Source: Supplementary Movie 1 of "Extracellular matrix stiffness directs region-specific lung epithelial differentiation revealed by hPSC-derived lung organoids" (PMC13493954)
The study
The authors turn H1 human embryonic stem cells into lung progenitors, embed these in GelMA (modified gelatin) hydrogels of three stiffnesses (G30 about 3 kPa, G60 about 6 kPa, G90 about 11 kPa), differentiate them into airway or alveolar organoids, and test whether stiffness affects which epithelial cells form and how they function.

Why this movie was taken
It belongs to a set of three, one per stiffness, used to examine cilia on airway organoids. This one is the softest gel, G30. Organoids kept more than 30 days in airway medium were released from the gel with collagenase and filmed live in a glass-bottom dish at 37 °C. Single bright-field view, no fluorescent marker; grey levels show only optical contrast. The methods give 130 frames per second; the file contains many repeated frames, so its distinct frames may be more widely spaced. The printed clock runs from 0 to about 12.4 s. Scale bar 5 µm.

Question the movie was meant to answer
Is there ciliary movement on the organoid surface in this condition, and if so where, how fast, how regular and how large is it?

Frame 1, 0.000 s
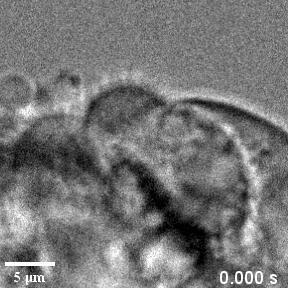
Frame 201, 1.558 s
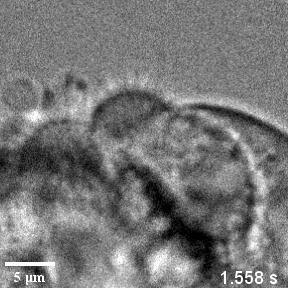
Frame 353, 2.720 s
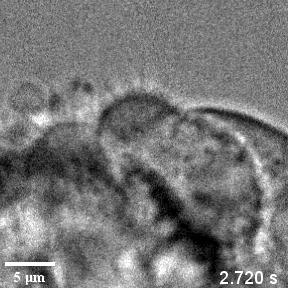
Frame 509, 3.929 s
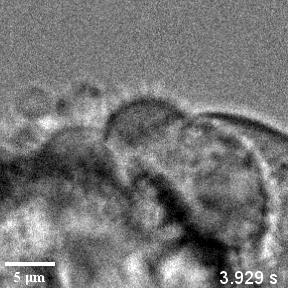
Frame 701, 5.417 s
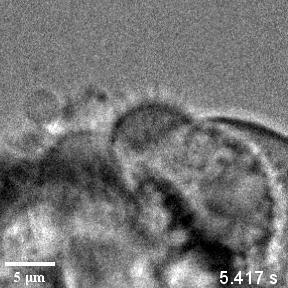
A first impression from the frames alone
The still spikes are coarsely spaced and could be retraction fibres or basal protrusions, a reading the notes omit. The frames show a corona of distinct pale spikes about 2 µm high, spaced by my eye at roughly 0.7-1 µm, keeping their fan-like arrangement. Microvilli and the cilia of a mature multiciliated cell are generally packed more closely than this, so each spike may be a clump, or the structures may be something else. The organoid was freed from gel by collagenase, and cells leaving a matrix commonly keep retraction fibres, filopodia or matrix residues on the formerly embedded face. Stillness fits these as well as microvilli or immotile cilia. Bright-field diffraction may also hide shafts between visible spikes.

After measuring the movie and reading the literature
Still spikes on the dome: identity unresolved
On the one bulging cell filmed, pale spikes about 2 µm high show no sideways beating (8 of 8 traced) while a patch beside them beats at about 8 Hz; the paper appears to show the same spikes as cilia, but nothing in this movie can tell still cilia, bundled microvilli and leftover matrix fibres apart.

The tests that would name these spikes cannot be run: there is no stain, electron microscopy or collagenase-free control for this cell. What follows concerns one dome in one movie.

The corona is real. After following the drifting dome and averaging, its outer face carries a fan of pale lobes that recurs in all eight time blocks (correlation at least 0.986). Six clear strong lobes stand 1.0-1.4 µm apart at the rim and about 2 µm high; two weak lobes lie between. The first reader's 0.7-1 µm is right only if the weak ones count.

The spikes do not visibly beat. In 8 of 8 traced lobes there is no sideways line between 2.5 and 12 Hz, while an injected 0.02 µm sway is recovered in all eight. A patch immediately left beats at about 8 Hz in 3 of 3 boxes. Against this, brightness power is raised at the left edge, where moving debris overlaps the leftmost traced lobe and the untraced end lobe. Bending in depth was not tested.

Coarse spacing is a weak clue. The view is edge-on in bright field, so lobes may be groups. Beating G60 cilia also look coarse, but their spacing could not be separated from a control region. Spacing rules out neither cilia nor microvilli.

Retraction fibres or gel residue remain possible, given collagenase release and apical-in organoids elsewhere in the paper. An exposed beating patch alongside and one smooth neighbouring edge speak against them, though what the patch is attached to is unknown. I lean to bundled microvilli (42%) over short non-beating cilia (35%), with matrix-related fibres at 12%. These are judgements.

The paper itself favours cilia. The review-file Fig. 3b outlines a separated pale corona on a dark G30 dome that looks like this one (by eye only; the published figure could not be opened). Its scheme allows sparse distal cilia. If it is the same cell, the representative length image shows structures with no visible beating here. That does not make the paper's averages wrong: at least 10 cilia per field and three fields per batch were measured, and its beating kymograph presumably comes from elsewhere.

New is only the measured spacing and lack of sway on this dome. It is a caution about identification, not evidence for retraction fibres.

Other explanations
1) Short, sparse, non-beating or immature cilia, about 35%. FOR: the review-file Fig. 3b outlines what looks like this corona as the G30 ciliary region; the paper reports shorter G30 cilia (3.15 µm), its scheme has distal ciliated cells with sparse cilia, Fig. 3d labels G30 sections as cilia, and earlier text says 9+2 structure was not seen in G30, which would suit poor motility. AGAINST: no lateral beating in 8 of 8 traced lobes beside an 8 Hz patch; lobes are shorter than the reported mean; no marker here.
2) Retraction fibres, basal filopodia or gel residue (first reader), about 12%. FOR: collagenase release; stillness and sparse lobes; organoids are called apical-in before 3 days of suspension used for infection, and no inversion is described for filming. AGAINST: an exposed beating patch alongside; the one clear neighbouring edge is smooth by eye (1 of 1). Even height is only weakly against. Not excluded.
3) Diffraction, glycocalyx or mucus ridges, about 11%. FOR: pale lobes with dark tips are a mixed phase image and focus is unknown. AGAINST: the smooth neighbour shows an unbroken halo.
4) Noise, drift or compression: rejected, as the pattern recurs in all 8 time blocks.
The reader's spacing argument failed to discriminate: beating G60 cilia also look like coarse streaks, but my spacing test there did not separate them from control (1.8-2.1 against 1.7-2.6 µm; peaks per frame 3.2 against 1.5), so it supports neither side.

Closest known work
PMC13493954 (source, opened): nearest; same condition and apparently the same dome, shown as cilia in Fig. 3b. Left as new: measured spacing and lack of beating on this one dome, and doubt about the identity. PMC8956608 (opened at passages): human airway epithelium with phalloidin for actin-rich microvilli and tubulin for cilia, the marker test needed here; no live spacing. PMC10762242 (opened at passages): nasal organoids become apical-out with beating cilia as gel degrades; no still corona in the passages read. PMC11714201 (opened at passages): apical-out airway organoids after matrix reduction; no still corona in the passages read. PMC12827581 (opened at passages): airway cilia shorten distally, which fits short cilia as a rival; no still corona. One search for retraction fibres on collagenase-released organoids gave no match (not exhaustive).

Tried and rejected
Rim fit in a check was loose (2.1 px) and replaced by a 0.5 px fit. A check's peak analysis failed on missing edge pixels and was redone in a check. G60 autocorrelation is shaped by its filter and not used; G60 streak spacing did not beat its control. Off-cell SD in a check (9.99 against corona 11.5) did not separate corona from background as a number, because debris and the next cell enter the band; the plotted central arc is flat. Variance at the spikes in a check looked like motion; no line was found in the ciliary band, but very slow change was not explained. Left-edge power is given above. Three boxes at other sites gave 3.2-4.2 Hz, and one below the dome 7.06 Hz; not pursued. G90 registration unstable. Bead movies 4-6 not opened: per their captions they show fluorescent beads.

